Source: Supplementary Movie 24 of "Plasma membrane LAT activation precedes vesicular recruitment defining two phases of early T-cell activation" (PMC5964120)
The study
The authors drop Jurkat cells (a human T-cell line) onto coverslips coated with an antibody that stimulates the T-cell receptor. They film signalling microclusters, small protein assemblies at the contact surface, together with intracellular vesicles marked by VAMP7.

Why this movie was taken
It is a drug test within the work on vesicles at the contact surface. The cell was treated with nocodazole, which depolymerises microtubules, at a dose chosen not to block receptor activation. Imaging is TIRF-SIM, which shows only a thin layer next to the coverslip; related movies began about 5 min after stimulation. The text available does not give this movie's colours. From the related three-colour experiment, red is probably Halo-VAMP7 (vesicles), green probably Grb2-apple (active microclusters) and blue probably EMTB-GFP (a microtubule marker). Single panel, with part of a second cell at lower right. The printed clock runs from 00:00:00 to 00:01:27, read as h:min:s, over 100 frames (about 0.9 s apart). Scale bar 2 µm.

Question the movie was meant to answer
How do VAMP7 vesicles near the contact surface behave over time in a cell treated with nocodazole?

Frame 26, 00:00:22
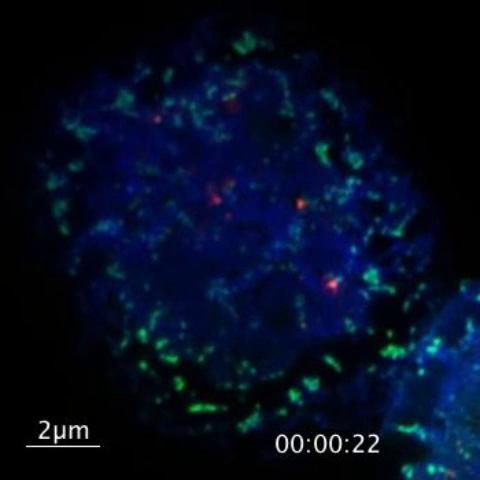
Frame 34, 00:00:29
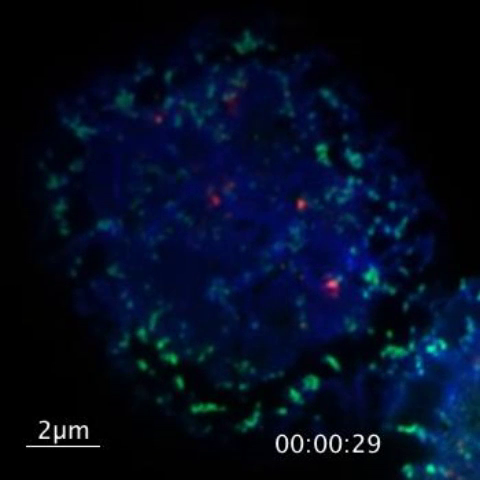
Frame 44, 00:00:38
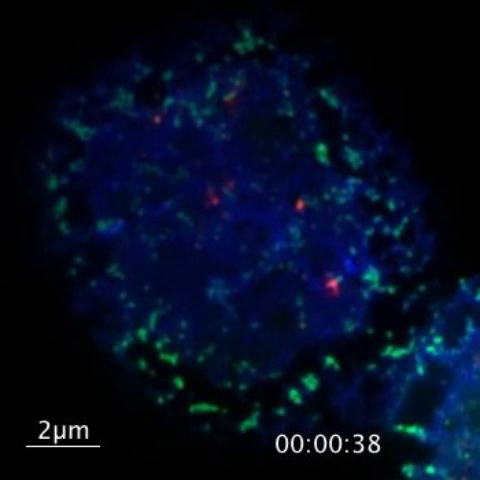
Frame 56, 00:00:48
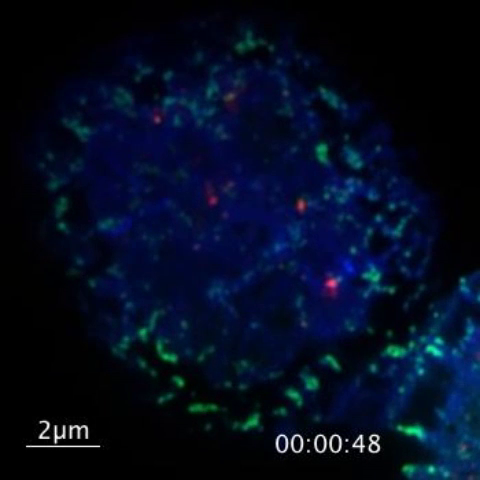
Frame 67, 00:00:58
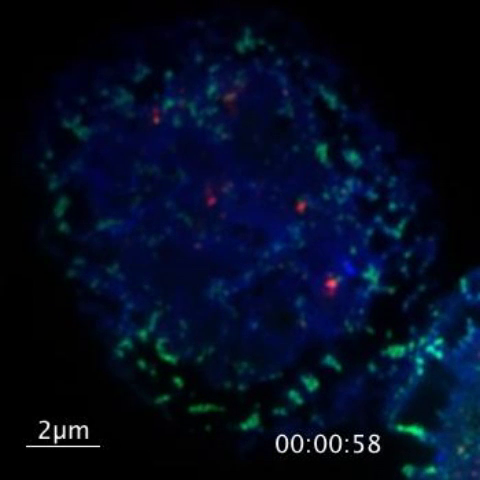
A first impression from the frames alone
A short EMTB patch becomes compact next to the largest VAMP7 group and persists, suggesting a drug-resistant hub. Seen: an elongated EMTB patch comes up around 00:00:29, is sharp by about 00:00:33, weakens around 00:01:09 and regains a core by the end, always at the same site. It is the most lasting compact EMTB feature of the treated cell and lies beside its densest VAMP7 group. Known: the centrosome of an activated T cell moves toward the contact, and short stable microtubules near it can resist nocodazole. Inference: the vesicle group may sit at a centrosomal or Golgi-derived remnant instead of being randomly stranded. Local cytoplasm or a membrane fold could look the same.

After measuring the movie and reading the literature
Microtubule-marker patch beside stalled vesicles in drug-treated T cell
In one T cell treated with a microtubule-dissolving drug, a small bright patch of microtubule marker appears about 0.6 µm from the largest stalled vesicle group and lasts about a minute; it is most likely a leftover piece of microtubule, and nothing shows that it organises or holds the vesicles.

First, what could not be tested: no centrosome, tubulin, Golgi or membrane label exists, there is no washout, and there is no second nocodazole movie. The hub idea therefore stands untested, on one patch in one cell.

The patch itself is real. After removing Grb2 and VAMP7 bleed from blue, an EMTB-only spot rises at frames 30-33, dominates the main cell, dims around frame 79 and partly recovers at the end. No other main-cell EMTB object lasts as long. The field does not drift. The movie has 64 distinct frames, not 100.

The description needs two corrections. The patch slides about 0.3 µm and rounds up while the VAMP7 group and Grb2 clusters move a pixel or two. And 'next to' means a centre distance of 0.84 falling to about 0.6 µm. Only 1.6% of the cell is that close to the largest VAMP7 group and 7.8% to any of five groups, but the patch was chosen after the fact. Closeness to Grb2 means nothing: 36% of the cell qualifies.

Two other EMTB structures came and went in this field: a fibre in the same cell, 2.5 µm from any VAMP7, and a clear straight rod in the neighbour. The rod shows that filaments survived, or regrew, in this preparation. Treatment was 2 µM with five minutes of pretreatment, and disruption was judged by eye.

My reading is a residual or regrown microtubule fragment in the thin TIRF layer (about 60%, inferred). A centrosomal or Golgi-linked focus remains possible (15-20%), and one that actually holds the VAMP7 group about 10%. Against the hub: steps of patch and vesicles do not correlate, no aster stands out, and in published Jurkat cells at 1 µM nocodazole only 25.6% had the centrosome at the substrate.

Several measurements favour the hub or a true association. EMTB around this VAMP7 group was already at the 98th percentile before the patch, and at the 94th with the patch site masked. Raw positions correlate at 0.72-0.74. The neighbour's rod carries a red-green spot, so 2 of 3 long-lived EMTB structures lie near red signal; 9-18% of shifted rods were as close. In the untreated Movie 21 no such preference appears.

The paper uses this movie for the arrest of VAMP7 movement, which I also measure (0.83 against 0.19). Figs 1 and 5 and Supplementary Figs 1 and 4 do not show the patch. Its practical value is a caution: microtubule removal in this field was probably incomplete.

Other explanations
(a) Centrosome, or short stable or Golgi-linked microtubules with clustered endosomes: about 15-20%. For: brightest lasting EMTB spot of the main cell beside its largest VAMP7 group; high EMTB around that group before frame 30 and with the patch masked; the paper calls the VAMP7/LAT pool likely MTOC-associated. Against: it comes up within seconds, slides 0.3 µm without the vesicles, no aster stands out from the general mesh, and only 25.6% of Jurkat cells in 1 µM nocodazole had the centrosome at the substrate. A change of depth could explain appearance, not the slide.
(b) Local cytoplasm or membrane fold: about 15%. For: EMTB is mostly diffuse here. Against: green at the site stays about 25 while blue goes 109 to 165; the patch is small and moves. The diffuse Grb2 pool is dim, so not excluded.
(c) Bleed-through, drift or compression: under 5%. Near-repeated frames reduce the sample to 64 but do not create the patch.
(d) EMTB-GFP aggregate or autofluorescence: about 5%, untested.

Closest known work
Nearest: PMC2586653 (opened). Same: Jurkat on a stimulating surface, micromolar nocodazole, a tubulin focus taken as centrosome still scored (25.6% at the substrate, 322 cells, 1 µM). Differs: fixed cells, no VAMP7, no live patch. Left as new: only the live EMTB patch near one stalled VAMP7 group, in one cell.
PMC5964120 (source, opened): reports the arrest and an MTOC-associated VAMP7/LAT pool, not residual EMTB.
PMC3708132 (opened in part): stable detyrosinated microtubules after T-cell receptor triggering; says nocodazole completely disrupts the T-cell network.
PMC6599081, PMC7916135 (opened in part): Jurkat in nocodazole, GMAP210 captures VAMP7 on mitochondria; a different observation.
PMC2808253 (opened in part): T cells in 20 µM nocodazole, nothing on VAMP7 in the passages read.
Seven searches returned no title or opening describing a nocodazole-resistant EMTB focus beside VAMP7.

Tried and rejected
Bleed-through and drift: rejected. Fixed site: rejected. Grb2 closeness as meaningful: rejected (36% of cell). Aster: none distinct. Co-movement of patch and VAMP7: not found in steps (0.06, -0.12), although raw positions correlate at 0.72-0.74 through shared slow trends.
My first version said the second cell's VAMP7 was untested. I tested it, and it came out against my reading: a red spot lies 0.08-0.36 µm from the rod, depending on threshold, and 9-18% of shifted rods were as close. The spot is orange (red and green), is present at frame 61 before the rod, and red and green correlate at 0.70 in that cell, so its VAMP7 identity is uncertain; the visible area is only 5.9 µm2.
The 'red groups' at y>420 in a check are scale-bar text and were ignored.

